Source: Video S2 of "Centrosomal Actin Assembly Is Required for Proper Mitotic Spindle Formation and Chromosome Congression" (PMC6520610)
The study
The authors film actin and microtubules in cultured, non-transformed mammalian cells entering mitosis, and use inhibitors of actin nucleation to test whether actin has a role in mitosis.

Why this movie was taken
It is part of the basic description of actin in dividing cells, with no drug treatment mentioned. A live NIH 3T3 mouse fibroblast is filmed by confocal microscopy from mitotic entry. Green is endogenous actin, labelled by a stably expressed shuttling anti-actin nanobody (sAC, actin-chromobody) that enters both cytoplasm and nucleus, so diffuse green may include probe not bound to filaments. Red is microtubules (mCherry-β-tubulin, low stable expression). DNA is not labelled. Single merged panel; the printed clock (min:s) runs from 00:00 to 15:00 over 31 frames, about 30 s apart if evenly spaced. Scale bar 5 µm.

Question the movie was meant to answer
How are actin and microtubules arranged during mitotic entry, and does either arrangement change over time, where and when?

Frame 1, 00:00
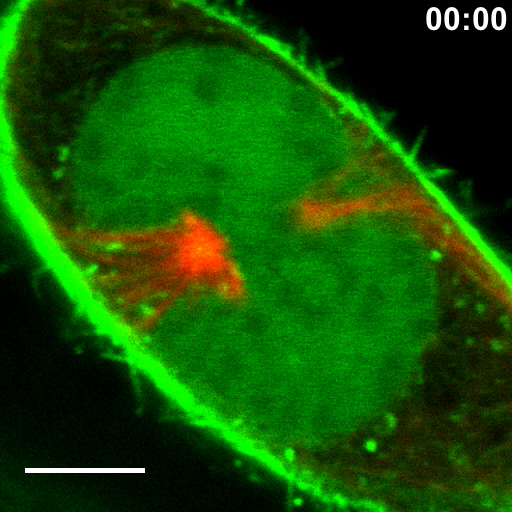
This is a fibroblast preparing to divide. Two centrosomes nucleate the microtubules that will build the spindle, while cortical actin supports the shape and tension of the rounding cell. In most mammalian cells, centrosomes separate along the nuclear envelope in prophase. The envelope then breaks down, nuclear and cytoplasmic contents mix, and microtubules gain access to the chromosomes. Actin's role at the cortex is well known, but whether it also assembles near the forming spindle is less settled. The film follows both polymers through this transition without a drug.

The cell appears to be in late prophase. The nucleus still holds a diffuse actin-chromobody signal that ends sharply against darker cytoplasm, so the envelope is probably still a working barrier. That signal shows no clear filaments and may be monomeric actin or free probe; its darker patches are perhaps condensing chromosomes or remnants of nucleoli. Two microtubule asters sit on opposite sides, each in a deep nuclear indentation, with bundles reaching back toward the cortex, so the centrosomes have already separated. Microtubules are denser at one aster, though the other may lie partly out of focus. Filamentous actin is concentrated in the cortex and its thin outward protrusions, with scattered cytoplasmic puncta, probably vesicle-associated, and no obvious enrichment around either aster.

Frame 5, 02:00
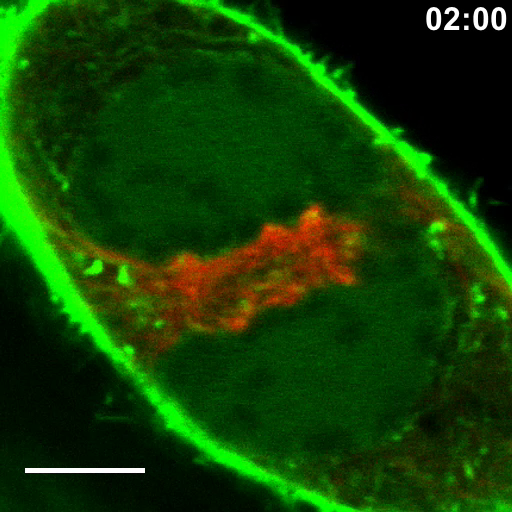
The nucleus is losing actin-chromobody while its envelope still keeps tubulin out, and the two microtubule arrays are joining into an early spindle. Nuclear probe falls steadily from the first interval and has halved by 02:00, from about 3.3 to 1.6 times the cytoplasmic level. The cytoplasmic level holds steady, which argues against general bleaching. Diffuse tubulin is still absent from the nucleus, so the envelope is not yet open to everything. Active export of actin and probe could explain the loss, as could a partial leak; in chicken DT40 cells a nuclear reporter escapes before the lamina disassembles [PMC8823707].

The second aster loses its visible link to the cortex by 01:00, as a thin microtubule bridge connects it to the first. By 02:00 a continuous, ragged band fills a groove between two nuclear lobes, probably through new growth, crosslinking and motor sliding, although centrosome movement through the focal plane could contribute.

Bright actin clumps appear between the first aster and cortex at 01:00, and some persist, perhaps on vesicles. Fine actin strands border the fading nucleus, and by 01:30–02:00 short streaks and puncta lie in and along the microtubule band, perhaps the first filaments near the forming spindle.

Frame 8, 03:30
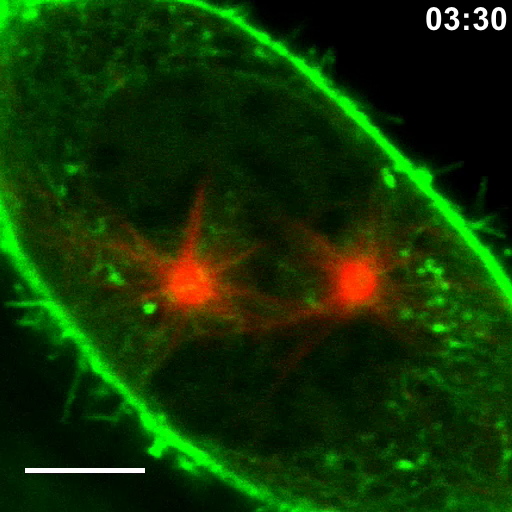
The nuclear envelope loses its barrier to tubulin between 02:00 and 02:30, and the microtubule band resolves into a bipolar prometaphase spindle. Diffuse tubulin rises several-fold in the former nuclear space by 02:30, and microtubule signal in the outer cytoplasm falls by about half by 03:30. In HeLa cells, barrier loss dilutes tubulin dimers and dissolves peripheral microtubules [PMC5778756]; the same is probable here. Fibres bow between two poles at 03:00, and by 03:30 each pole is a compact, dense aster sending short bundles into former nuclear space. The poles lie 6.5–6.9 µm apart, so this is mainly reorganisation. Centrosome maturation and minus-end focusing probably drive it, though poles coming into focus could add brightness.

Actin now accompanies the young spindle. Thin streaks run lengthwise through the band at 02:30, strands follow the bowed fibres and surround both poles at 03:00, and a patchy mesh remains around them at 03:30. Probe there slightly exceeds the general cytoplasm, although free probe contributes. Nuclear probe drops below the cytoplasm by 03:00, which free mixing alone would not cause; cytoplasmic probe is perhaps held on filaments.

Actin puncta, some ring-like and probably vesicular, gather between the second aster and cortex. The cortex stays continuous, and the cell's short axis widens from about 13.8 to 14.5 µm as it rounds.

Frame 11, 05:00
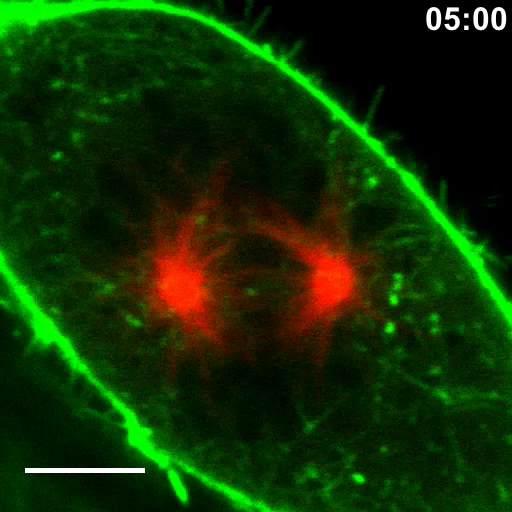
The prometaphase spindle is gaining microtubules and shortening slightly, as its poles move from about 7 to 6.3 µm apart, mostly by 04:30. This suggests that inward forces, perhaps from minus-end motors or chromosome links, now slightly outweigh outward sliding, although tilt of the spindle could add to it. Both poles send out denser fans into the former nuclear space, and a bowed bundle spans one side while the earlier bridge on the other side thins. These fibres are probably searching for kinetochores, but with DNA unlabelled, attachment cannot be judged.

Actin is moving from a mesh around the spindle to more distinct strands. At 04:00 a branched strand arches between the poles along the bowed microtubules, and longer strands cross the cytoplasm by 04:30; by 05:00 curved strands lie between the second pole and cortex. Probe in the spindle zone falls from slightly above the cytoplasmic level to about four-fifths of it, so the early spindle actin is thinning or dispersing. Puncta become fewer beside the first pole but persist beyond the second. Actin between the poles changes from frame to frame, so the strands are short-lived rather than a stable array. Cortical actin stays strong while its clumps and protrusions rearrange.

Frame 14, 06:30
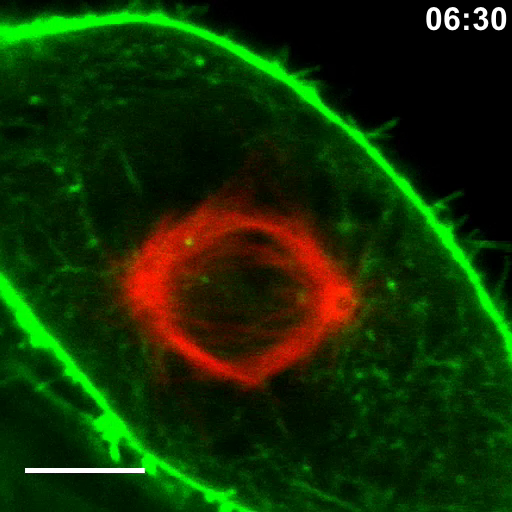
The spindle is lengthening again and closing into a fusiform cage. Pole separation grows steadily from about 6.4 to 8 µm, reversing the earlier slight shortening, probably as plus-end motor sliding and microtubule growth overtake inward forces; a change in spindle tilt could contribute. Opposing fans first converge on one flank, then meet on the other by 06:00, and both become thick, bowed bundles by 06:30, while astral fibres look shorter or sparser. Crosslinking is probably gathering microtubules into these bundles. Thin fibres cross the microtubule-poor core. Dark zones flanking the equator could be chromosomes arranged around the spindle, as in prometaphase of other mammalian cells.

Actin becomes more clearly organised outside both poles. At 05:30 fine parallel strands leave the first pole beside its astral microtubules, one follows a converging flank bundle, and others lie beside the second pole. By 06:00 the second pole has a comb of short parallel strands. Their overlap with astral fibres is weak but above chance at 05:30–06:00 and fades by 06:30, as the astral fibres shorten, so these strands may track or share growth sites with them. Inside the cage there are only weak diffuse signal and scattered puncta, so an internal filament array is not evident.

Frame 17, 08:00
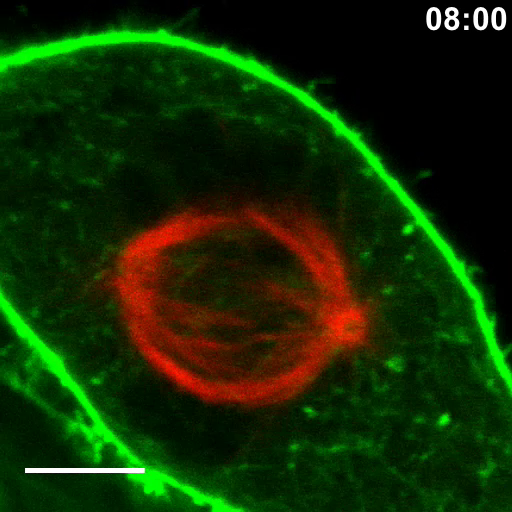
The prometaphase spindle is still growing, now widening as well as lengthening. Its poles move from about 8 to 9 µm apart and the cage becomes roughly 1 µm wider, so the pointed flanks round into bowed bundles. Continued sliding and polymerisation, with chromosomes wedged against the fibres, could produce this, although tilt may contribute. The second pole stays compact around a small ring-like centre, probably its centrosome. The first loses its single bright focus from 07:00 to 07:30 and becomes a broad arc, through poorer focusing of minus ends or a centrosome leaving the focal plane. More fibres cross the core by 08:00, perhaps as kinetochore and bridging bundles mature.

Faint actin streaks appear inside the cage, near the second pole at 07:00 and the first at 08:00. They hint at internal filaments, but they do not persist in place and remain close to diffuse background. Outside, the radiating strands beside the poles become less distinct, while puncta persist beyond the second pole. Cortical actin stays strong as many of its thin protrusions shorten or disappear, consistent with continued rounding.

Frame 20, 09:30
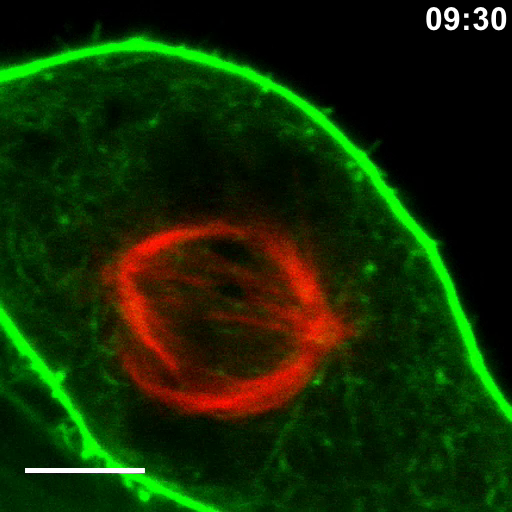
The spindle stops growing and shortens by just under 1 µm, mostly by 09:00, while its microtubules gather into fewer, more distinct bundles. The second pole and the cortex beside it shift inward by similar amounts, so cortical retraction or cell drift may contribute, as may spindle tilt or a slight inward excess of force. Fibres cross much of the core at 08:30. By 09:30 a thick bundle from the first pole has split from the outer flank and ends inside the spindle, perhaps a kinetochore fibre or one leaving the focal plane. Small voids lacking both probes, clearest near one flank from 08:30, are probably chromosome arms; alignment cannot be judged.

Cytoplasmic actin keeps remodelling without a sustained rise in strands: they become more distinct on the first pole's side while those beyond the second pole weaken. Fine strands fill much of the cytoplasm at 08:30, and by 09:30 curved strands lie beside the first pole and a longer one extends from the spindle flank toward the cortex. Fewer puncta remain beyond the second pole, which may reflect dispersal or focus. Faint actin overlaps spindle fibres, especially near that pole, but forms no stable internal array.

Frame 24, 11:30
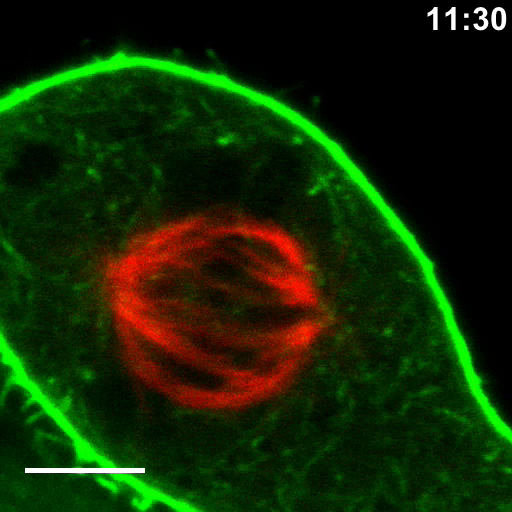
The spindle has stopped changing size and is reorganising its interior: over two minutes its length and width barely change, while the hollow cage fills with distinct bundles. The inner fibres are thin and patchy at 10:00, and one flank looks interrupted beside the first pole at 10:30. By 11:30 several thick bundles curve towards both poles around dark gaps, as expected if kinetochore and bridging fibres mature around chromosomes; attachment and alignment remain unseen, and no anaphase is visible. The second pole keeps its ring-like centre until about 10:30, then loses it as the first regains a denser focus. This exchange favours spindle tilt over real loss of focusing.

Actin puncta appear briefly beside the second pole's flank and inside the spindle, without building an array. By 11:00–11:30 short strands are more distinct beyond that pole and through the cytoplasm, suggesting continued filament remodelling. One cortical side moves inward while the opposite moves outward, with little spindle displacement, so the cell is probably reshaping around it.

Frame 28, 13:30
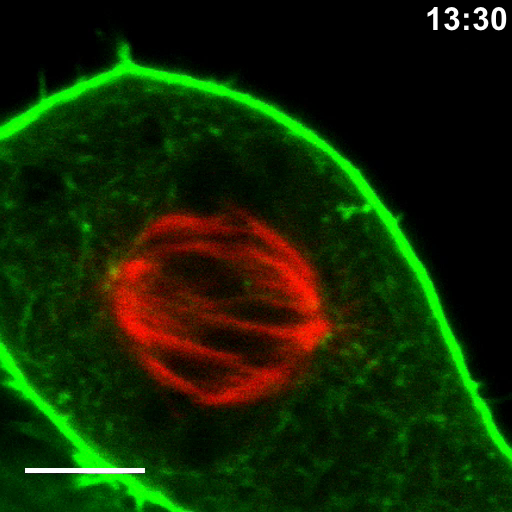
The spindle holds a steady size while its fibre bundles keep rearranging, as expected when sliding and inward forces balance. Its length stays near 9 µm and its width near 8 µm. The second pole closes into a dense focus by 12:30, with short astral fibres pointing toward the cortex, while the first pole splits into two bundle groups at 12:00–12:30 and stays broad. Focusing of minus ends or spindle tilt could explain either. Bundles now span much of the core, and dark zones still flank the equator, probably chromosomes, but there is no sign of anaphase.

Cytoplasmic actin turns over faster than the spindle changes: a long curved strand runs toward the first pole at 13:00, and only shorter pieces and puncta remain there at 13:30. Puncta touch the second pole at 12:30 and both poles at 13:30, possibly vesicles or short-lived actin assemblies. Inside the spindle, isolated puncta appear without a filament array.

The cortex beside the second pole still creeps inward by about 0.4 µm, while the cell's short axis stays near 15.5 µm and the opposite cortex barely moves, so rounding in this plane has nearly stopped. A protrusion at the cell's peak becomes thicker, perhaps a retraction fibre holding that point.

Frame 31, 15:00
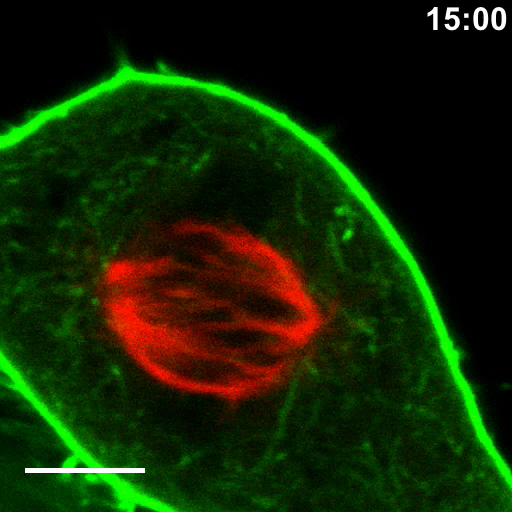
The spindle remains in prometaphase or early metaphase as its interior becomes more finely fibrous. Its length stays near 9 µm, while its width falls from about 8.4 to 7.4 µm after 14:30, perhaps through bundling and chromosome congression, or tilt. One flank fades before reaching the first pole, where a compact focus sits apart from a broader arc; the opposite flank becomes a continuous bow. Uneven minus-end focusing could explain this, as could part of the pole lying out of plane. No anaphase is visible.

Cytoplasmic actin keeps remodelling around the spindle: strands gather beside the first pole by 14:30, and by 15:00 a long strand runs outward from near the second pole's flank, while others lie between spindle and cortex. Their link to microtubules is unproven. Probe inside the spindle is now only about half the cytoplasmic level, so actin is sparse there, though crowded microtubules and chromosomes may also exclude it. Thus actin was closest to the microtubules early, around barrier loss and pole formation, and then left the spindle zone while the bipolar form persisted; the cortex stayed strong throughout.

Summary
The fibroblast turns two separated centrosomes into a bipolar spindle while cortical actin supports its rounding. At 00:00 the nucleus holds actin-chromobody at about three times the cytoplasmic level, and each microtubule aster sits in a deep nuclear groove. Nuclear probe falls steadily from the start and halves by 02:00, while tubulin is still kept out. Tubulin enters between 02:00 and 02:30, marking loss of the envelope barrier, and outer microtubules then fade. A microtubule band links the asters by 02:00, and two compact poles appear by 03:30. The spindle shortens slightly until about 05:00, lengthens to roughly 9 µm by 08:00 as a hollow cage, then fills with bundles by 11:30. Motor sliding, polymerisation and crosslinking probably drive this, although tilt could contribute. Length then holds near 9 µm, and no anaphase occurs by 15:00.

Cortical actin stays continuous, its protrusions become fewer, and the short axis widens from about 13 to 15.5 µm by 08:30, then holds. Cytoplasmic strands are short-lived, most distinct at 04:00–06:30, and present to the end.

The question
Both arrangements change. Microtubules go from two asters (00:00) to linked poles (03:30), a cage (08:00) and a bundled spindle (11:30–15:00). Actin joins the young spindle early: streaks run through the microtubule band at 02:30, strands follow bowed fibres at 03:00–04:00, and parallel strands lie beside both poles at 05:30–06:00. Probe in the spindle zone slightly exceeds the cytoplasm at 03:00, then falls to about four-fifths by 05:00 and half by 15:00. Local overlap with microtubules is strongest at 02:30–03:00 and weaker later, although the microtubules stay bright, so channel bleed-through is an unlikely cause. Another film from the study shows clearer actin asters with similar early timing. No strand persists inside the spindle. One plane cannot exclude weak or out-of-plane filaments, diffuse probe contributes, and new assembly is not separated from existing filaments. Without a perturbation, function is untested.

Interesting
1. Nuclear probe halves before tubulin enters, and drops below the cytoplasm by 03:00. Active export may clear actin before breakdown (exportin-6 carries actin out [PMC6694222]), or the envelope may leak selectively; filament binding could hold probe outside. The order is clear, its cause uncertain. Image free GFP and sized dextrans beside the probe, and block export.

2. Actin puncta, some ring-like, gather beyond the second pole at 03:30 and bright ones are gone by 10:00. They may be actin-coated vesicles carried along astral microtubules. Confidence is low to moderate, since they may leave focus. Label endosomes, track puncta in rapid volumes, and acutely inhibit dynein.

3. The centrosomes first face each other across the nucleus's short axis, and the spindle forms near that axis. Prophase centrosome placement may set early spindle orientation. The alignment is visible, but causation is a guess from one cell. Measure nuclear and spindle axes in three dimensions across many cells, then shift centrosomes by confining cells or altering adhesion.

